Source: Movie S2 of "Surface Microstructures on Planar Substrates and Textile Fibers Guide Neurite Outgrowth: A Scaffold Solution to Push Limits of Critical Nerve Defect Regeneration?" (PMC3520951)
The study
The authors culture embryonic chicken spinal cord neurons on planar surfaces with micrometre-scale ridges and on textile fibres, and track growth cones in time-lapse images to test how surface shape and material affect neurite outgrowth.

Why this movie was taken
It is the example for a structured fibre, PET50/7: a 50 µm diameter PET (polyester) fibre with six equidistant lengthwise grooves cut by excimer laser, each 10 µm wide and 7 µm deep. Movie S1 is the comparison on an unstructured PET50 fibre. Cell reaggregates (90–140 µm across when seeded) were placed near the fibres on the flat Teflon holder; fibres and holder were coated with poly-D-lysine and laminin. Transfected neurons express a red fluorescent protein (DsRed variant), which shows the cells and their neurites. Single panel, confocal microscope, 37°C. The caption says 12 h, one picture every 5 min; many file frames are repeats. No clock or scale bar is seen in the first and last frames.

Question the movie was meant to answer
How do neurites and their growth cones move over time, in direction and speed, on and near a grooved fibre?

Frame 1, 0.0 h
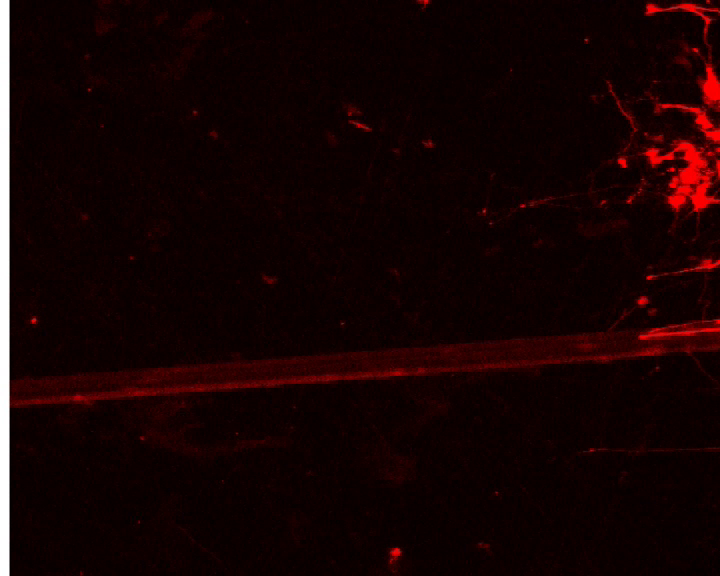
Spinal cord neurons in a reaggregate, its DsRed-filled somata clustered at the field's edge, have already sent neurites out over two laminin-coated surfaces: the flat holder and the grooved polyester fibre. Each neurite lengthens at its growth cone, where actin-driven filopodia and lamellipodia probe the substrate. From other work, integrins that bind laminin couple the actin flow to the surface, and microtubules then advance to consolidate the new shaft. DsRed fills the cytoplasm, so it reports shape but not the cytoskeleton, and untransfected neurites and glia stay unseen.

On the flat surface, neurites leave the cluster in several directions; some bend or fan into thin, beaded processes. On the fibre, at least two bright neurites run together, nearly parallel to its axis, the stronger ending in a blunt tip that is probably a growth cone. The fibre ahead has no comparably bright neurite; its faint glow is probably autofluorescence or scatter.

The grooves are about as wide as a growth cone, so their walls could limit sideways probing and keep advance lengthwise. Alignment alone does not prove this, because the fibre's curvature could also favour it, and another neurite on the flat holder runs almost parallel too. The movie will test whether these tips hold direction, and how steadily they advance. One frame gives no speed.

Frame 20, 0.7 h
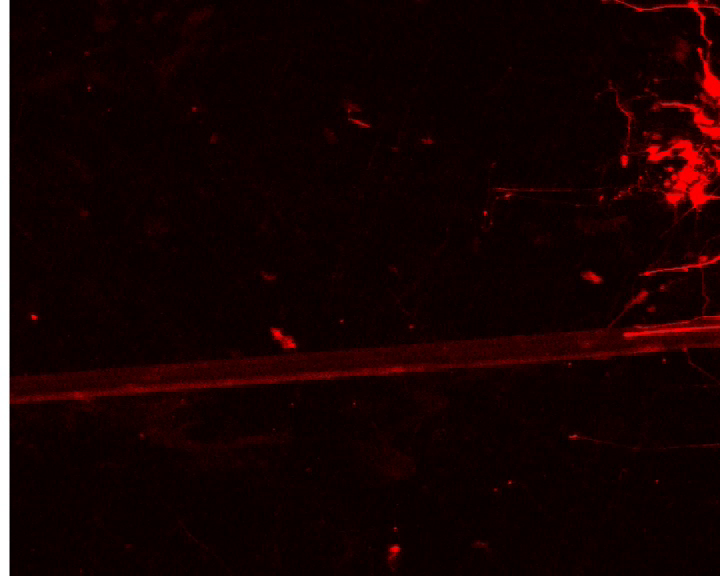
The growth cone on the grooved fibre advances along its axis without turning. If the glowing band spans the full 50 µm, its tip gains roughly 25-30 µm, about 40 µm/h, somewhat faster early than late.

Flat-surface neurites are more varied. The upper one barely moves at first, then extends more than twice as far as the fibre tip. The one beyond the fibre advances early, then stalls or slips back while its end bends toward the fibre. Another near the cluster ends in a hook. So the fibre tip stands out for steady direction, not speed, as expected if groove walls limit sideways probing, though curvature remains possible.

Beside the cluster, a thin neurite lengthens and its shaft straightens, probably because the growth cone's pull tensions a weakly attached shaft. Two bright bodies appear abruptly, one beside the fibre, and then stay put; these are probably settled cells or fragments, not outgrowth.

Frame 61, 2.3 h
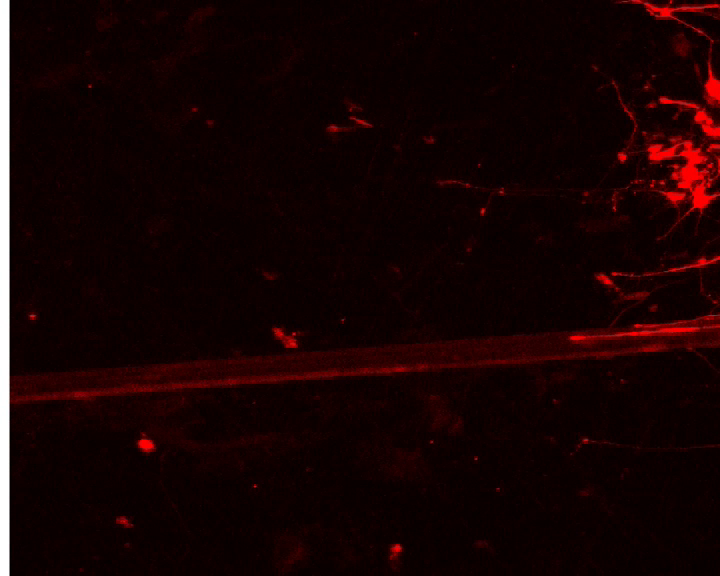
The leading growth cone on the grooved fibre keeps following the axis, but in steps. It advances steadily until about 1.5 h, nearly pauses, creeps, then surges in the last quarter hour. On the same 50 µm calibration it gains about 100 µm, averaging roughly 60 µm/h. A pause without a turn probably means adhesion or microtubule entry briefly limits advance while the guidance holds. A second tip becomes distinct behind it by 1.5 h, also aligned, then barely moves, so a shared surface does not give a shared pace.

On the flat holder, the upper neurite stalls where a thin transverse process meets it, then extends past that point, gaining nearly as much as the fibre neurite. The process may be a side branch or another neurite. The hooked neurite lengthens by about 50 µm until, near 1.9 h, its tip meets the bright body that settled ahead of it; the body changes shape, so it is probably a living cell. The neurite beyond the fibre slips back slightly. Near the cluster, a kinked neurite straightens and its junction shifts outward, consistent with tension moving a weakly anchored shaft. These differences do not yet separate groove guidance from fibre curvature.

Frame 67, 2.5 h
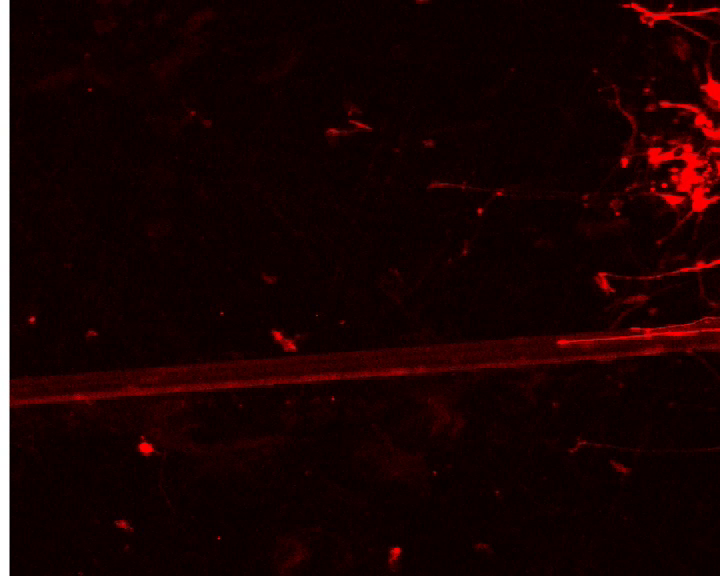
The leading growth cone on the grooved fibre continues its surge, still along the axis. It gains roughly 20 µm over about 10 minutes on the same calibration, or around 100 µm/h, well above its earlier average. Such bursts probably follow renewed adhesion and microtubule entry after the pause, though DsRed cannot show either. The second aligned tip behind it again hardly advances, so the burst belongs to one growth cone rather than to the fibre or the whole culture.

On the flat holder, the upper neurite also extends, somewhat less than the fibre tip, so fast growth is not unique to the grooves. Near the fibre, the hooked neurite's tip stays pressed against the settled bright body, which swings to point more toward the fibre. Because the body was there before the neurite reached it, its swing is probably a neighbouring cell shifting at the contact rather than a growth cone turning. The neurite beyond the fibre makes little headway, and its end angles away from the fibre. The fine beaded process beside the cluster dims and looks broken, either by retraction or by leaving focus.

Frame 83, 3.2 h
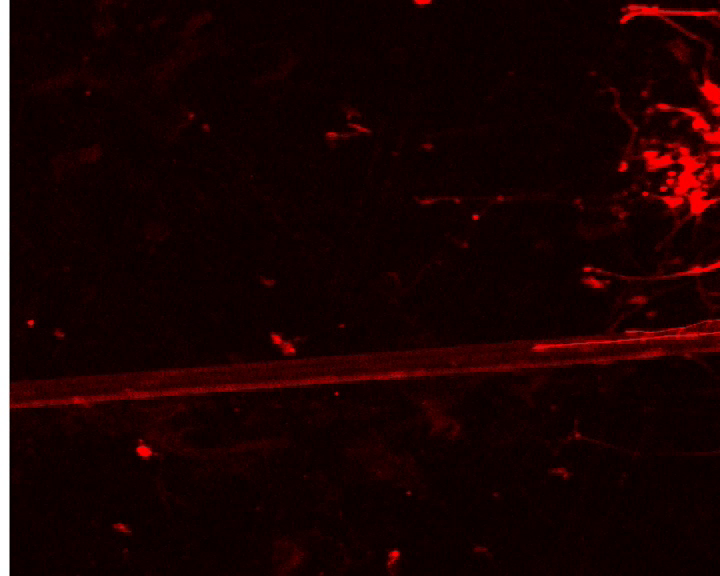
The leading growth cone on the grooved fibre keeps advancing along the axis, now at an even pace, with no pause. It gains roughly 40-45 µm, about 70 µm/h, so the burst has settled back toward its earlier average. This probably means microtubule entry is keeping up with adhesion at the tip. The second aligned growth cone, nearer the fibre's edge, still gains very little.

On the flat holder, the upper neurite extends about half as far, and its outer shaft and tip swing toward the fibre by more than the slight shift of the whole field. The neurite beyond the fibre also swings toward it without net extension, now with a short thin spike, probably a filopodium or fine branch. The hooked neurite's shaft end moves outward past the bright body and the two separate partly, as expected if the body is a neighbouring cell and not part of the growth cone. The flat-surface neurites thus reorient while the fibre tip holds course, though curvature could still explain this.

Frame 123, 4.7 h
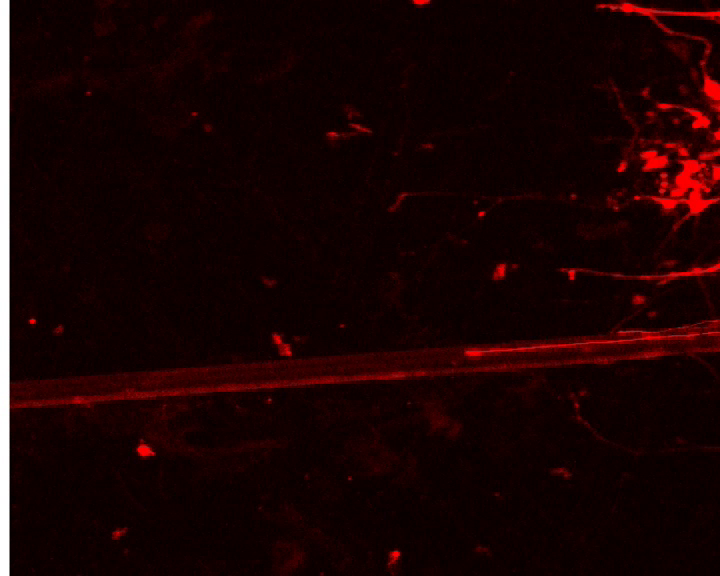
The leading growth cone on the grooved fibre keeps to the axis and speeds up late. It gains about 120 µm, averaging near 80 µm/h, slower mid-interval and fastest after 4.2 h, with no turn or retraction. Speed thus varies while guidance holds. The second aligned tip again barely advances.

On the flat holder, direction is less stable. The upper neurite extends until about 4.2 h, then its end bends sharply toward the fibre with little net gain. The neurite beyond the fibre also turns toward it and lengthens that way, probably along its earlier spike. Contact or a diffusible cue could steer them, but chance turning is equally possible. Yet from about 4.0 h a very faint neurite runs outward between the hooked neurite and the fibre, nearly parallel to the fibre, gaining roughly 85-90 µm at over 100 µm/h without a groove.

The bright body leaves the hooked neurite, changing shape with a small speck beside it as it travels roughly 165 µm outward. It had settled as a free body before the neurite reached it, so it is probably a migrating cell. The neurite it left straightens, advances, then stalls and sprouts a short side protrusion.

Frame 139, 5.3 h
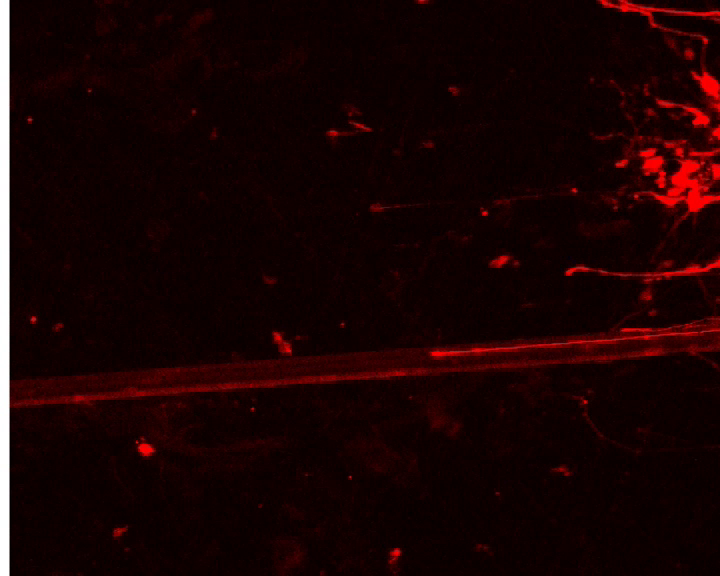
The leading growth cone on the grooved fibre sustains its fast run, advancing along the axis without pause or turn. It gains roughly 65 µm at about 105 µm/h on the same calibration, nearly as fast as the earlier burst but held for over half an hour, so adhesion and shaft assembly are probably keeping pace. The second aligned tip stays put.

On the flat holder, the upper neurite loses its sharp bend within about 15 minutes. Its shaft pulls straight and its tip extends outward some 35 µm, so the turn toward the fibre was transient. Growth-cone traction on a weakly attached shaft would explain this and weakens the case for a lasting cue from the fibre. The faint neurite nearer the fibre extends another 50 µm or so, still nearly straight. The hooked neurite's thin leading tip withdraws while its side protrusion becomes the blunt, curved end, without net growth. The neurite beyond the fibre makes no lasting gain. The detached body nearly stops travelling but reshapes, consistent with a living cell.

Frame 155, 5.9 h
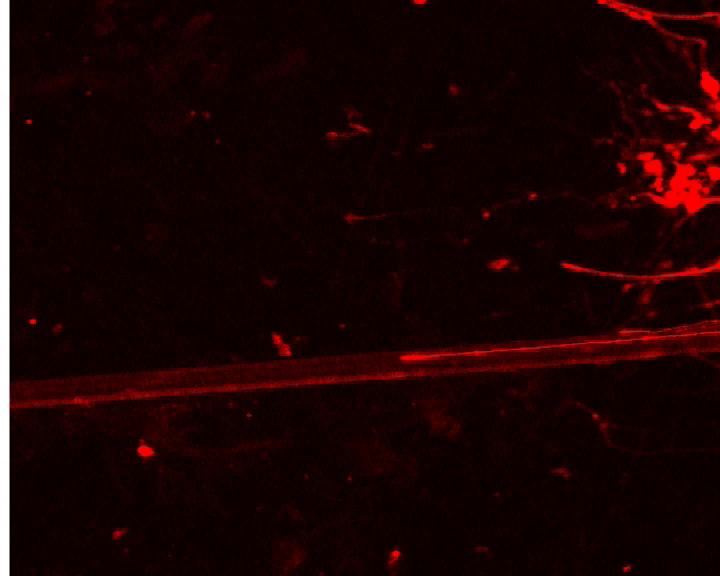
The leading growth cone on the grooved fibre still advances along the axis without turning, and its fast run eases only slightly. It gains roughly 55 µm, near 90 µm/h, at an almost even pace, so adhesion and shaft assembly probably stay matched. The second aligned tip stays put.

On the flat holder, the upper neurite hesitates, then extends almost as far, angling slightly toward the fibre. A bright swelling on its shaft fades as another brightens further out; this could be cytoplasm carried along the shaft or two varicosities changing independently. The faint neurite nearer the fibre gains about 50 µm by 5.7 h, then stalls, so straight, fast growth and stalling both occur on the flat surface. The hooked neurite's blunt end straightens and tapers, then points slightly away from the fibre with little net gain, so its reshaping again gives direction changes rather than growth. Beyond the fibre, the neurite's bright swelling slips back from its thin tip and its shaft kinks, probably as traction is lost and tension falls. Flat-surface turning toward the fibre therefore remains inconsistent.

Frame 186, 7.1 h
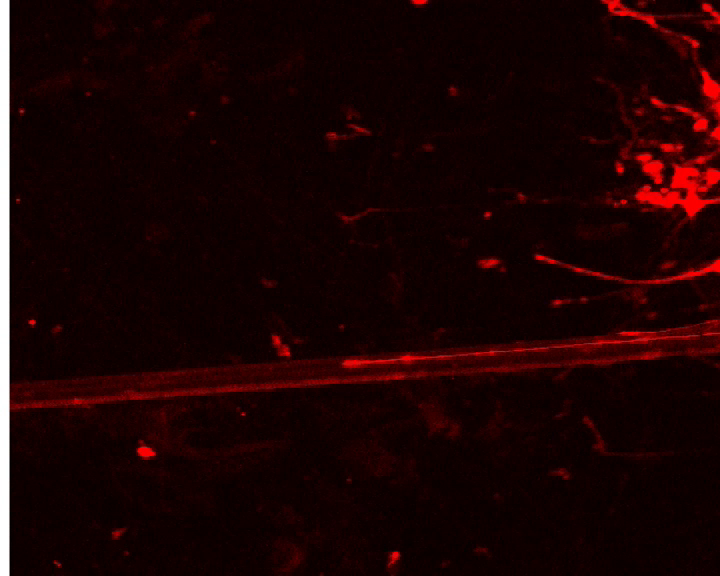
The leading growth cone on the grooved fibre advances without pausing, still along the axis. It gains about 105 µm, averaging near 90 µm/h, with only mild changes in pace, so both its direction and its forward drive are steady here. The second aligned tip stays put.

Near the fibre, a previously short process lengthens from about 6.3 h into a neurite on or just above the flat holder. It gains roughly 100 µm in 0.8 h, faster than the fibre tip and almost parallel to it. Rapid, fairly straight growth therefore does not require grooves. Its tip comes onto nearly the same line that the faint neurite took earlier, so it may be following that neurite, though a shared laminin path would look alike.

The hooked neurite extends about 50 µm, mostly between 6.3 and 6.7 h, angling away from the fibre, then stalls. The upper neurite makes almost no headway and its end bends back toward the fibre. The neurite beyond the fibre loses its fine leading tip after 6.5 h, probably by retraction. The detached body creeps outward late.

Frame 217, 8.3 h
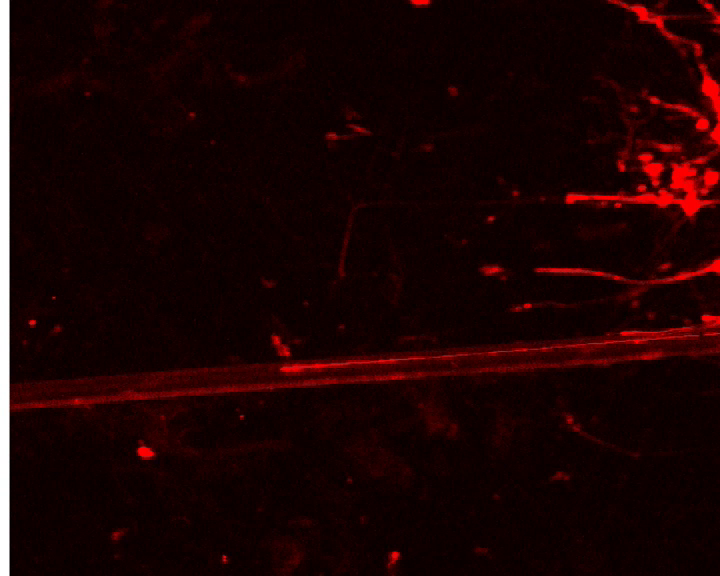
The leading growth cone on the grooved fibre keeps advancing, slowing only briefly near 7.4 h and fastest between 7.5 and 7.7 h. It gains about 115 µm, averaging near 95 µm/h, and draws level with the bright body beside the fibre without turning. The second aligned tip stays put, and a thicker tip appears behind it along the fibre's edge late in the interval.

On the flat holder, a thick neurite emerges from the cluster and extends over 100 µm with a blunt tip, nearly straight along the upper neurite's faint shaft. It is probably fasciculating, using adhesion to that shaft as guidance; straight growth again needs no groove.

The upper neurite's end grows roughly 100 µm toward the fibre from a sharp bend that itself shifts only some 20 µm outward, so this turn, unlike the earlier one, is being consolidated. Its cause remains unclear. The hooked neurite extends away from the fibre until about 7.7 h, then shortens and swings back, leaving no net gain. The newer neurite near the fibre advances about 75 µm. Beyond the fibre, the kinked shaft cuts its corner and straightens, probably as tension detaches it.

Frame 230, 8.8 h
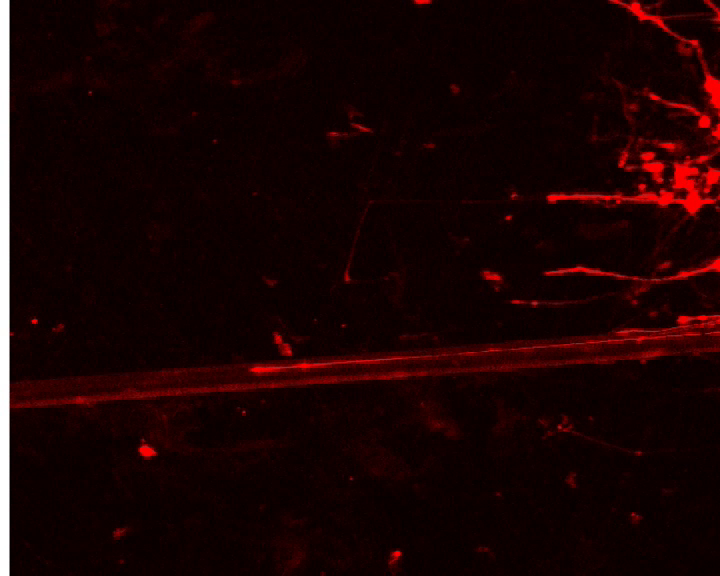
The leading growth cone on the grooved fibre makes another fast, even run along the axis. It gains about 55 µm, at about 110 µm/h, and passes the bright body beside the fibre without pausing or turning. Near the cluster, the thick tip along the fibre's edge advances about 45 µm, while the thinner second aligned tip barely moves. At the end a small bright spot appears at the fibre's opposite edge.

On the flat holder, the thick neurite continues along the upper neurite's shaft for about 35 µm, slowing at the end. The upper neurite's tip barely moves, but its bend shifts some 20 µm toward the cluster and the curved arm pulls straight. Tension is probably drawing a weakly attached corner between firmer anchors. The hooked neurite kinks and shortens slightly, and the newer neurite stalls. Beyond the fibre, the neurite's single end becomes a spread of bright specks, either a splaying, branching growth cone or local fragmentation.

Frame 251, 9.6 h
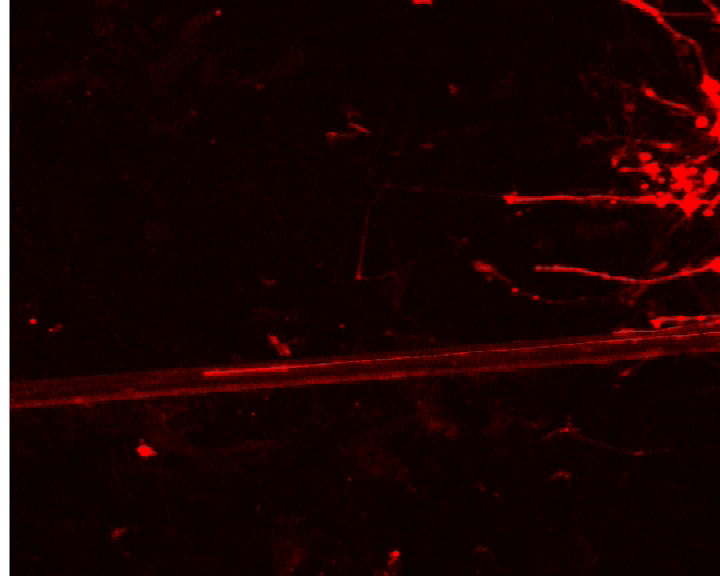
The leading growth cone on the grooved fibre stays on axis, gaining about 85 µm (near 105 µm/h), so its guidance remains steady. The thick tip along the fibre's edge advances more slowly, then flares toward the fibre. The small bright spot at the fibre's opposite edge moves about 40 µm outward and angles off onto the flat holder, probably a growth cone emerging from beside or beneath the fibre; contact with the fibre does not hold every neurite.

The thick neurite keeps following the upper neurite's shaft for roughly 70-75 µm, accelerating after 9.3 h as it reaches and passes small bright specks. Meanwhile the upper neurite's tip and bend both slip about 20-30 µm, mostly late and mainly toward the cluster. Its tip has probably lost adhesion; the follower's growth cone may also pull the shaft backward.

The newer neurite bends outward and its beaded shaft now reaches the detached body. That body settled freely, long before this neurite grew, so the neurite has probably contacted a separate cell. Beyond the fibre, the specks resolve into thin arms, favouring a splayed growth cone over fragmentation.

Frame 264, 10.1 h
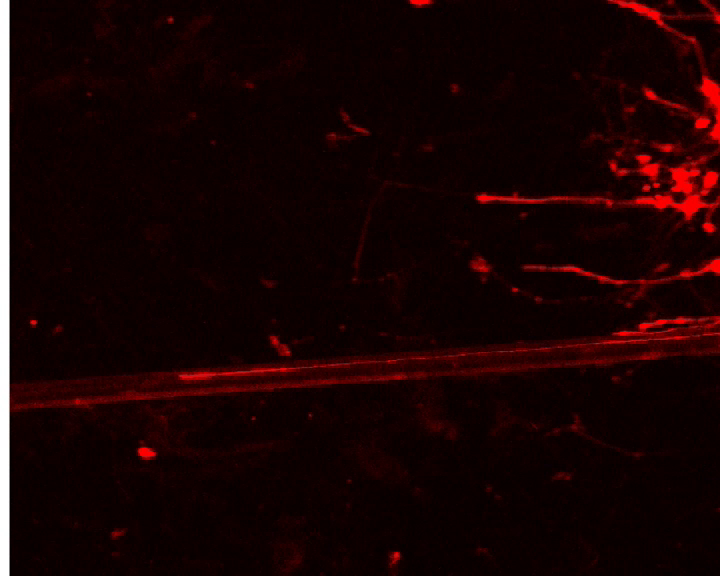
The leading growth cone on the grooved fibre holds its axis, gaining about 45 µm (near 85-90 µm/h) without pause or turn, so adhesion and shaft assembly probably remain matched. The thick tip along the fibre's edge advances some 20 µm, loses its flare and tapers along the fibre; the flare was probably brief probing. The second aligned tip stays put. The small tip that left the fibre's opposite edge gains about 20 µm more on the holder.

On the flat holder, the thick neurite matches the fibre tip, gaining about 50 µm along the upper neurite's shaft. The upper neurite's bend and tip stay nearly still despite this advance, which weakens my idea that the follower pulls the shaft backward. The hooked neurite gains roughly 20 µm and its shaft kinks. The bright body at the end of the beaded neurite broadens without moving. Beyond the fibre, the splayed end slips slightly back toward the cluster, probably because its arms grip weakly. A rounded, bright end on a short stalk moves about 30 µm out from the cluster, most likely another growth cone.

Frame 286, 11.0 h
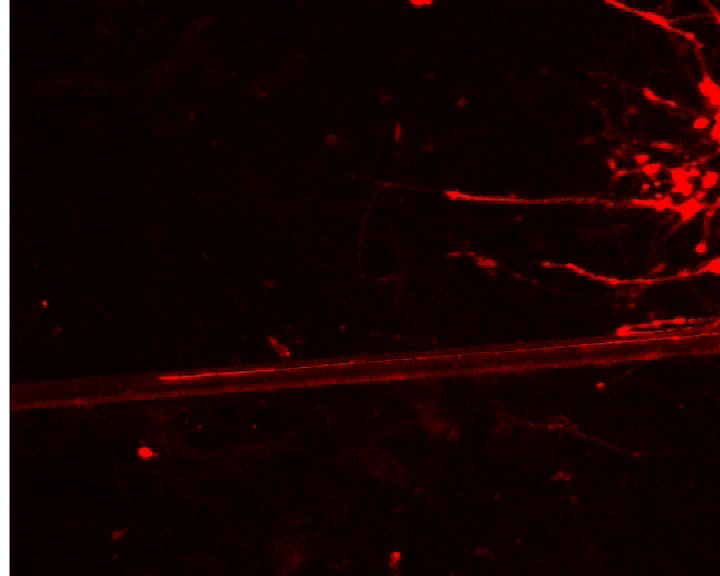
The leading growth cone on the grooved fibre slows to a near halt, still on axis. It gains about 30 µm by 10.5 h, then only some 5 µm, averaging about 40 µm/h, so guidance again outlasts forward drive. The thick neurite on the flat holder outpaces it, gaining roughly 55 µm along the upper neurite's shaft. At the fibre's edge, the thicker tip catches up with the thin tapered one and ends blunt.

From about 10.5 h, a thin process extends outward beyond the bright body that the beaded neurite had reached, while that neurite's shaft pulls straight. The neurite has probably resumed growth past the cell it met, though a process from the cell itself would look similar. The hooked neurite shortens steadily by about 30-35 µm, probably through lost adhesion. The upper neurite's outer arm dims from its end inward, losing some 35 µm of visible length, probably a retraction.

The stalked growth cone from the cluster lengthens further. The tip that left the fibre's opposite edge gains about 30 µm on a faint shaft. Beyond the fibre, the splayed neurite's end turns from slipping back to moving outward again.

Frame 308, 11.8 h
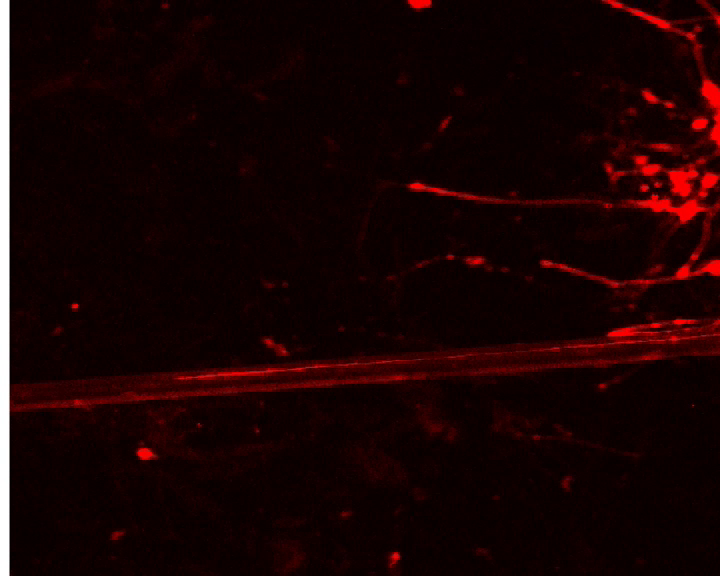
The leading growth cone on the grooved fibre now withdraws, its first clear retraction in this movie. It slips back by about 30 µm along the same axis, mostly by 11.7 h, and its bright blunt end fades and thins. Adhesion or actin-driven traction has probably failed, letting shaft tension win. The grooves may limit sideways turning, but they do not prevent retreat.

The thick neurite on the flat holder meanwhile gains about 60 µm and nears the upper neurite's bend with a tapering tip. Whether it turns there will test the idea that it follows that shaft. The upper neurite's outer arm keeps shortening from its end. At the fibre's edge, the thicker tip creeps forward 15-20 µm and tapers.

The stalked growth cone from the cluster advances about 50 µm and appears to reach the hooked neurite's shaft, though a projected view cannot prove contact. The hooked neurite straightens without net growth. The process beyond the bright body shows more clearly, curving toward the fibre. Beyond the fibre, one of the splayed arms becomes the main shaft and carries a bright swelling about 40 µm outward. The small tip that left the fibre stalls, then slips back some 20 µm.

